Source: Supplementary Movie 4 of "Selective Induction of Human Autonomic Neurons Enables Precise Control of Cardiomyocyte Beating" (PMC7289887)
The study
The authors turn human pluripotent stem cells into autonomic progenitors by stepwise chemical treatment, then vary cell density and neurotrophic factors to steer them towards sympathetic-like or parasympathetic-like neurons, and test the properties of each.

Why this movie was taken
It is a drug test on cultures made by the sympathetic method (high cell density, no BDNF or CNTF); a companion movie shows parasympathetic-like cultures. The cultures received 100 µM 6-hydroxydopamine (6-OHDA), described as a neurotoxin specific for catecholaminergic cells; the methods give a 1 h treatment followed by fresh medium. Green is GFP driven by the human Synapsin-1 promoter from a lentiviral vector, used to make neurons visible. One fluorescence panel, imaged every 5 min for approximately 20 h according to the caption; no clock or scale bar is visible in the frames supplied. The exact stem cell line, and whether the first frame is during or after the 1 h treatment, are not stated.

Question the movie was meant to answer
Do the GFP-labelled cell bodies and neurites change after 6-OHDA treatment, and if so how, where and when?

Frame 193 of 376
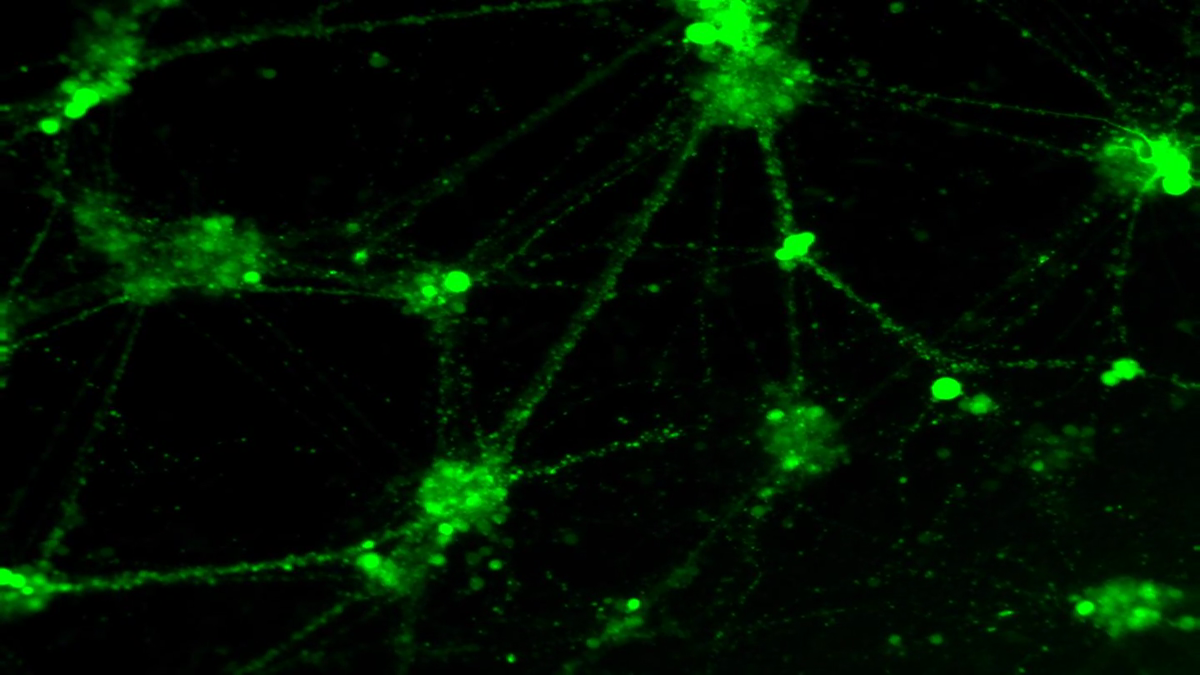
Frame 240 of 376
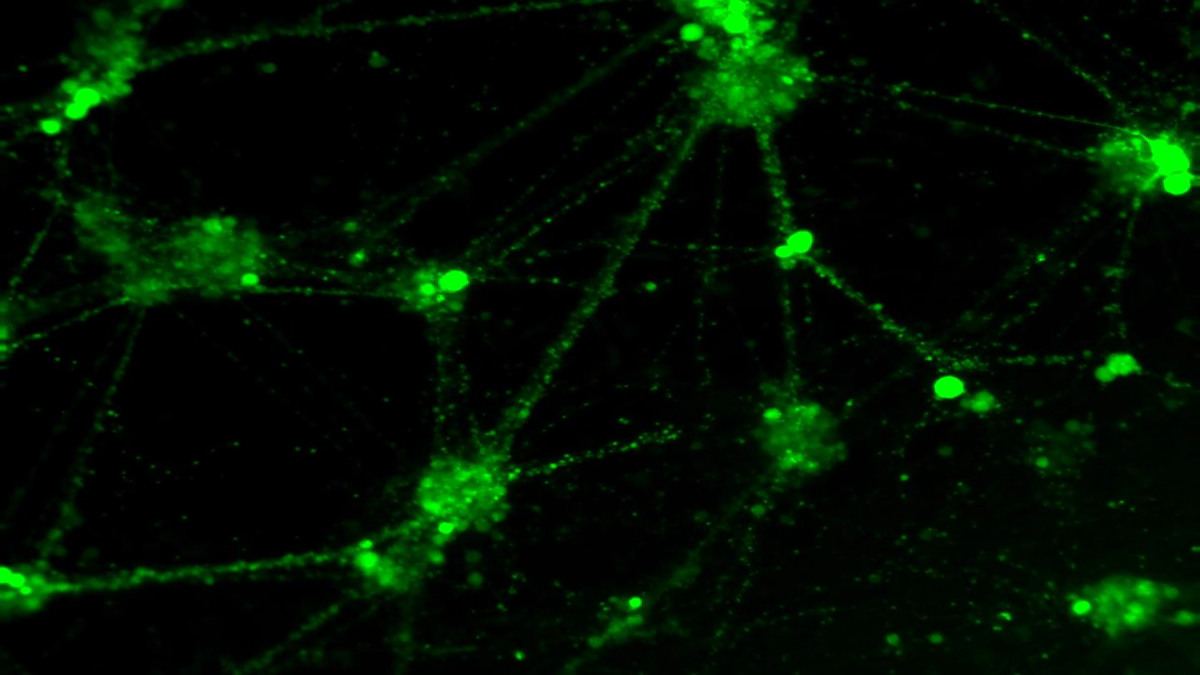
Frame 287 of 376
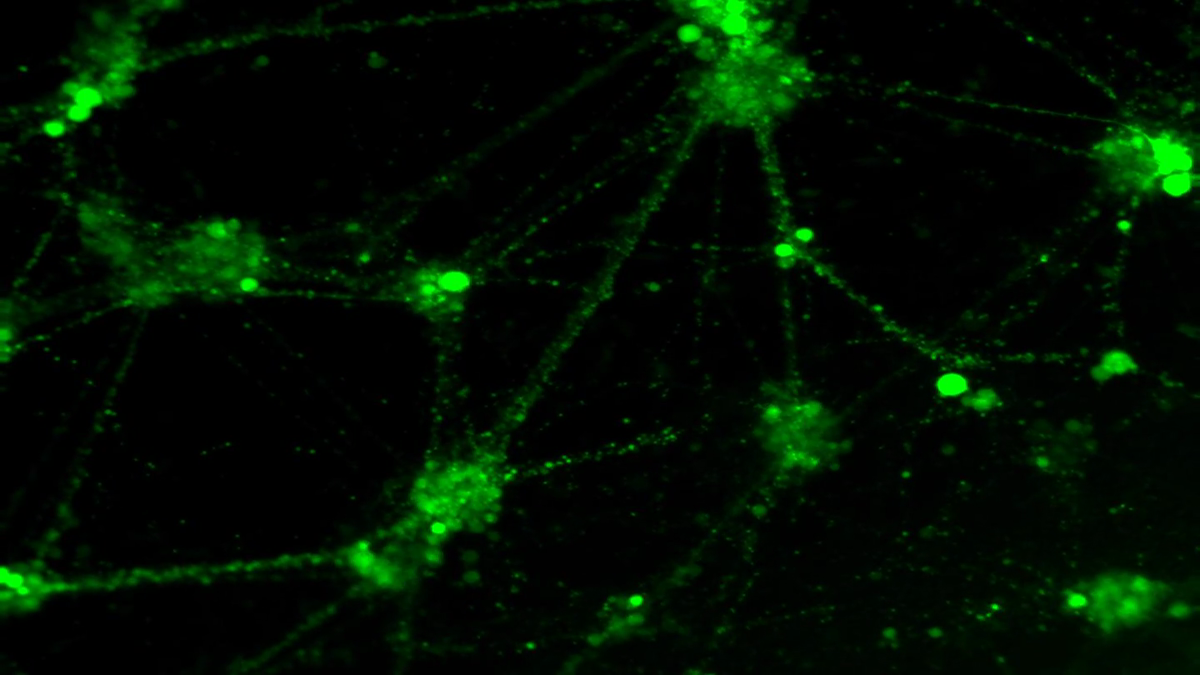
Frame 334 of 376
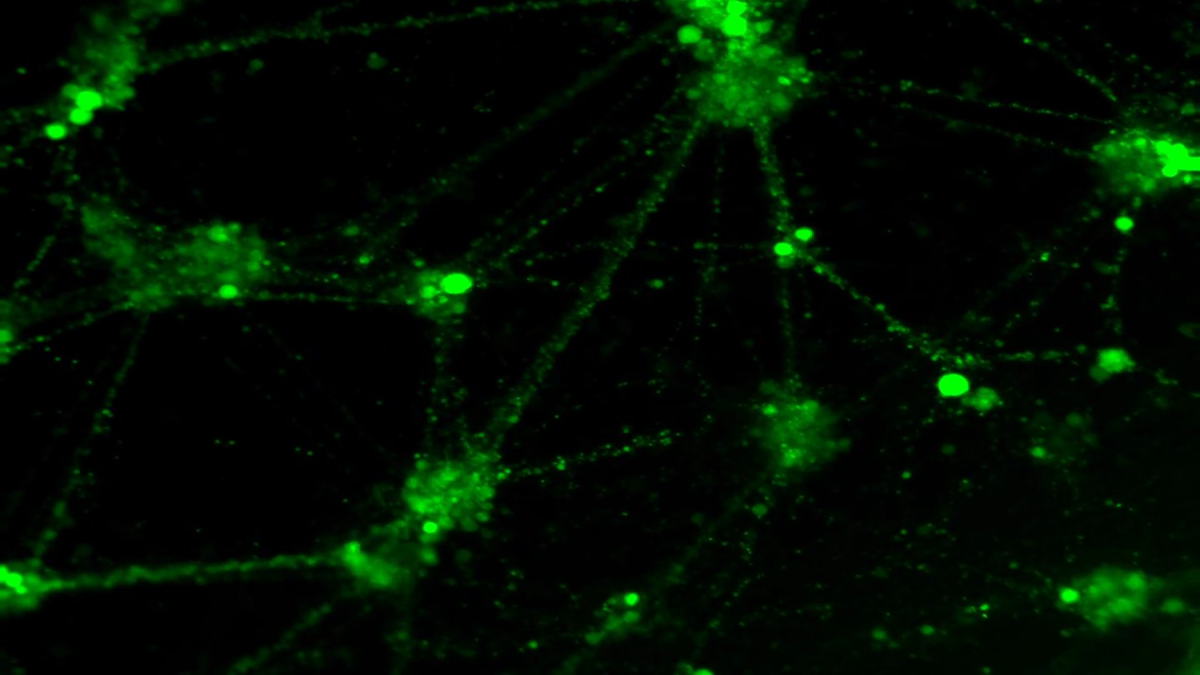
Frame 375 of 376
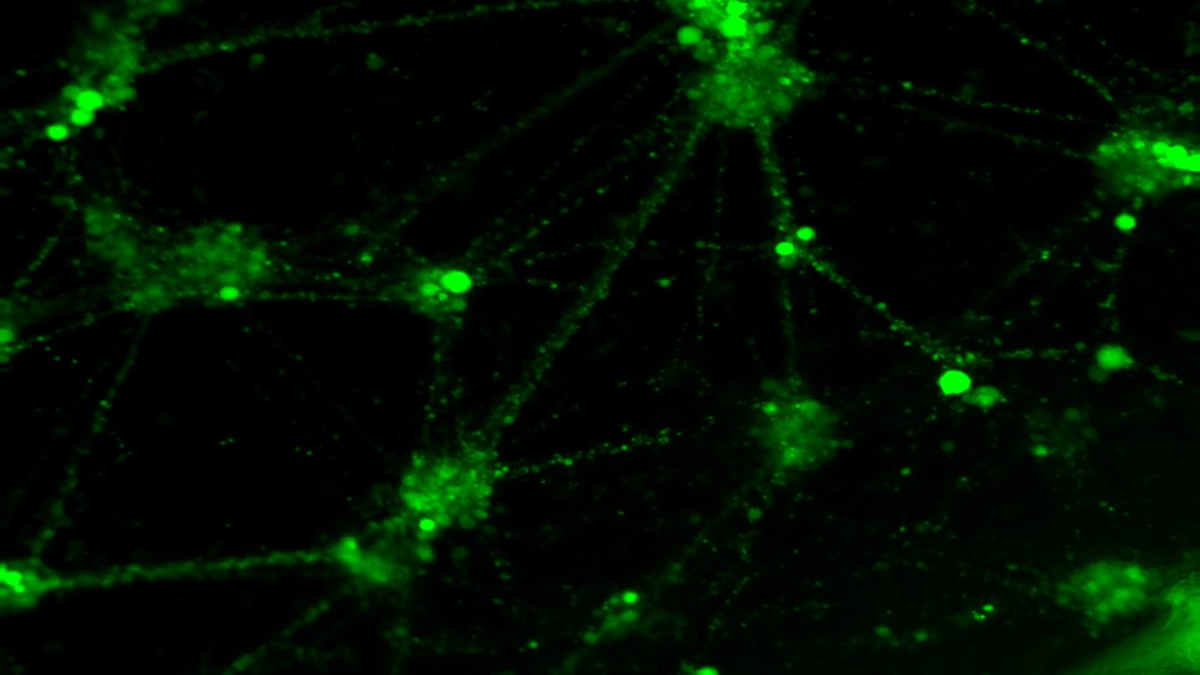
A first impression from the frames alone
The poisoned network still moves: a whole cluster is displaced toward its surviving cable. Seen: the lower-central cluster and its satellite group creep left over the second half of the movie. Isolated neurite dots in the nearby cell-free space, and the middle cluster above, stay almost fixed, so stage drift is unlikely. The lower-left cable stays continuous and straight, while the links up to the middle cluster are reduced to sparse dots. Inference: opposing cables have lost pull unevenly, so residual tension or active contraction in the surviving cable, or in unlabelled cells along it, drags the cluster. The notes describe the cables as anchored and miss this motion. If real, cluster displacement would be a mechanical readout of which bundles still bear load, which GFP continuity alone cannot give.

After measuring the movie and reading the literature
Poisoned nerve-cell clump slides sideways along its network
In one nerve-cell culture treated with 6-hydroxydopamine, a clump and the line of cells attached to it slid left over the last ten hours, but one of four clumps in the unharmed companion culture moved further, so the slide cannot be read as a sign of which connections still pull.

The cause of this movement was not tested: there is no untreated sympathetic culture, no cut cable and no view of unlabelled cells. What can be tested is the motion, and it is real. From frame 193 to the end, the lower-central clump moves 19 px left, its satellite 13 px and the group at the far left of the cable 11 px, while the middle cluster and a bright pair of dots stay within about 3 px. Spots inside the clump agree, and a planted 10-px shift is recovered correctly. Stage drift and loss of edge cells do not explain it.

The motion is less special than described. In the last 10 h, 4 of 10 tracked groups move more than 10 px, three of them on this one line. Other groups move other ways, and many faint dots in the void are not fixed. The late phase begins near frame 235, after an earlier small shift and a plateau.

Does the surviving cable pull? The left cable does keep the most GFP after frame 193, losing 20% against 25-36% for the others, and the distances to the top cluster and right chain grow by 1% and 5%. This fits a net leftward pull. But the cable does not shorten as a whole: satellite to left end stays 340 to 338 px, because both ends travel left. Opposing links are beaded yet traceable, and the distance to the middle cluster even falls by 2%. Any pull would have to come largely from beyond the image.

The controls cut both ways. In Movie 5, where neurons were reported unaffected by the same drug, one of four clumps slides 45 px and fuses with its neighbour. Groups also rearrange in Movie 1, though tracking there is poorer. So large clump motion does not require dying neurites. Yet in the last 10 h only one of four Movie 5 clumps moves over 10 px, so more movement in the damaged culture is not excluded. These counts are small and the cultures differ in density. I therefore favour ordinary rearrangement at only about 50%, with drug-induced imbalance at 25%.

The paper reports destruction against survival; none of its four figures shows this experiment and the supplement only captions the movies. Most sequenced cells were non-neuronal, so unlabelled carriers remain possible. The nearest paper opened, PMC3222678, already describes clusters coupled through tensed bundles in healthy circuits. Only the degenerating setting is left as new, in one field. Clump displacement cannot be used here to map load-bearing bundles.

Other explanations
1. Uneven loss of opposing tension from 6-OHDA, pull coming from beyond the left edge: about 25%. For: from frame 193 the left cable lost the least GFP (20%) against diagonal 36%, SW cable 33%, up-links 30%, right chain 25% (computed); cluster-to-top grew 506 to 512 px and cluster-to-chain-tip 218 to 229 px; more groups move late than in Movie 5. Against: every opposing link is still traceable; cluster-to-middle distance fell 2%; no cable loss was timed to the onset at ~235; GFP does not measure force, and the GFP bands were fixed in space while cables moved.
2. The left cable itself shortens and drags the cluster: about 10%. For: cluster-satellite distance fell 110.2 to 105.6 px and satellite to first cable point 106 to 99 px after 193. Against: satellite to left end 340 to 338 px (-0.6%), since the left end also moves left, and the rest of the cable (Lc3-Lc1) lengthened 2%.
3. Unlabelled cells carry the groups: about 10%. For: 906 of 993 sequenced cells were non-neuronal. Against: the fixed dot pair and middle cluster show no whole-sheet flow. Not testable without phase contrast.
4. Stage drift, focus or cell loss alone: under 5%.

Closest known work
Nearest: PMC3222678 (opened, passages): rat hippocampal circuits; straight fascicles between clusters inferred to be under tension, imbalance drags neighbours closer, the circuit acts as a coupled entity. Same: coupled clusters. Left as new: the setting only, human sympathetic-like neurons degenerating after 6-OHDA, in one field.
PMC5478281 (opened, passages): mouse olfactory explants; axon tension drives zippering, and a contracting explant pulls its axon network; no toxin.
PMC6783273 (opened, passages): migration, clustering and fasciculation in cortical cultures; no toxin.
PMC4379946 (not opened): spheroids joined by neurite bundles.

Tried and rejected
Stage drift (middle cluster and dot pair within about 3 px). Loss of right-edge cells alone (interior spots move). A jump at frame ~258 (no shift). Whole left cable shortening (constant within 1%). Left end leading (no lag resolved, 4 distinct frames per step). Fixed-window tracking underestimated motion and was replaced; left-end tracking stopped at the border and was repeated with padding. Withdrawn from my first draft: that clumps in Movie 5 generally move further (only 1 of 4 does), and the use of the right-chain GFP drop at frames 103-151 as a test of cable release, because that band contains a cell body lost at about frame 146. Phase-contrast tracking of Movie 1 failed and is not used.

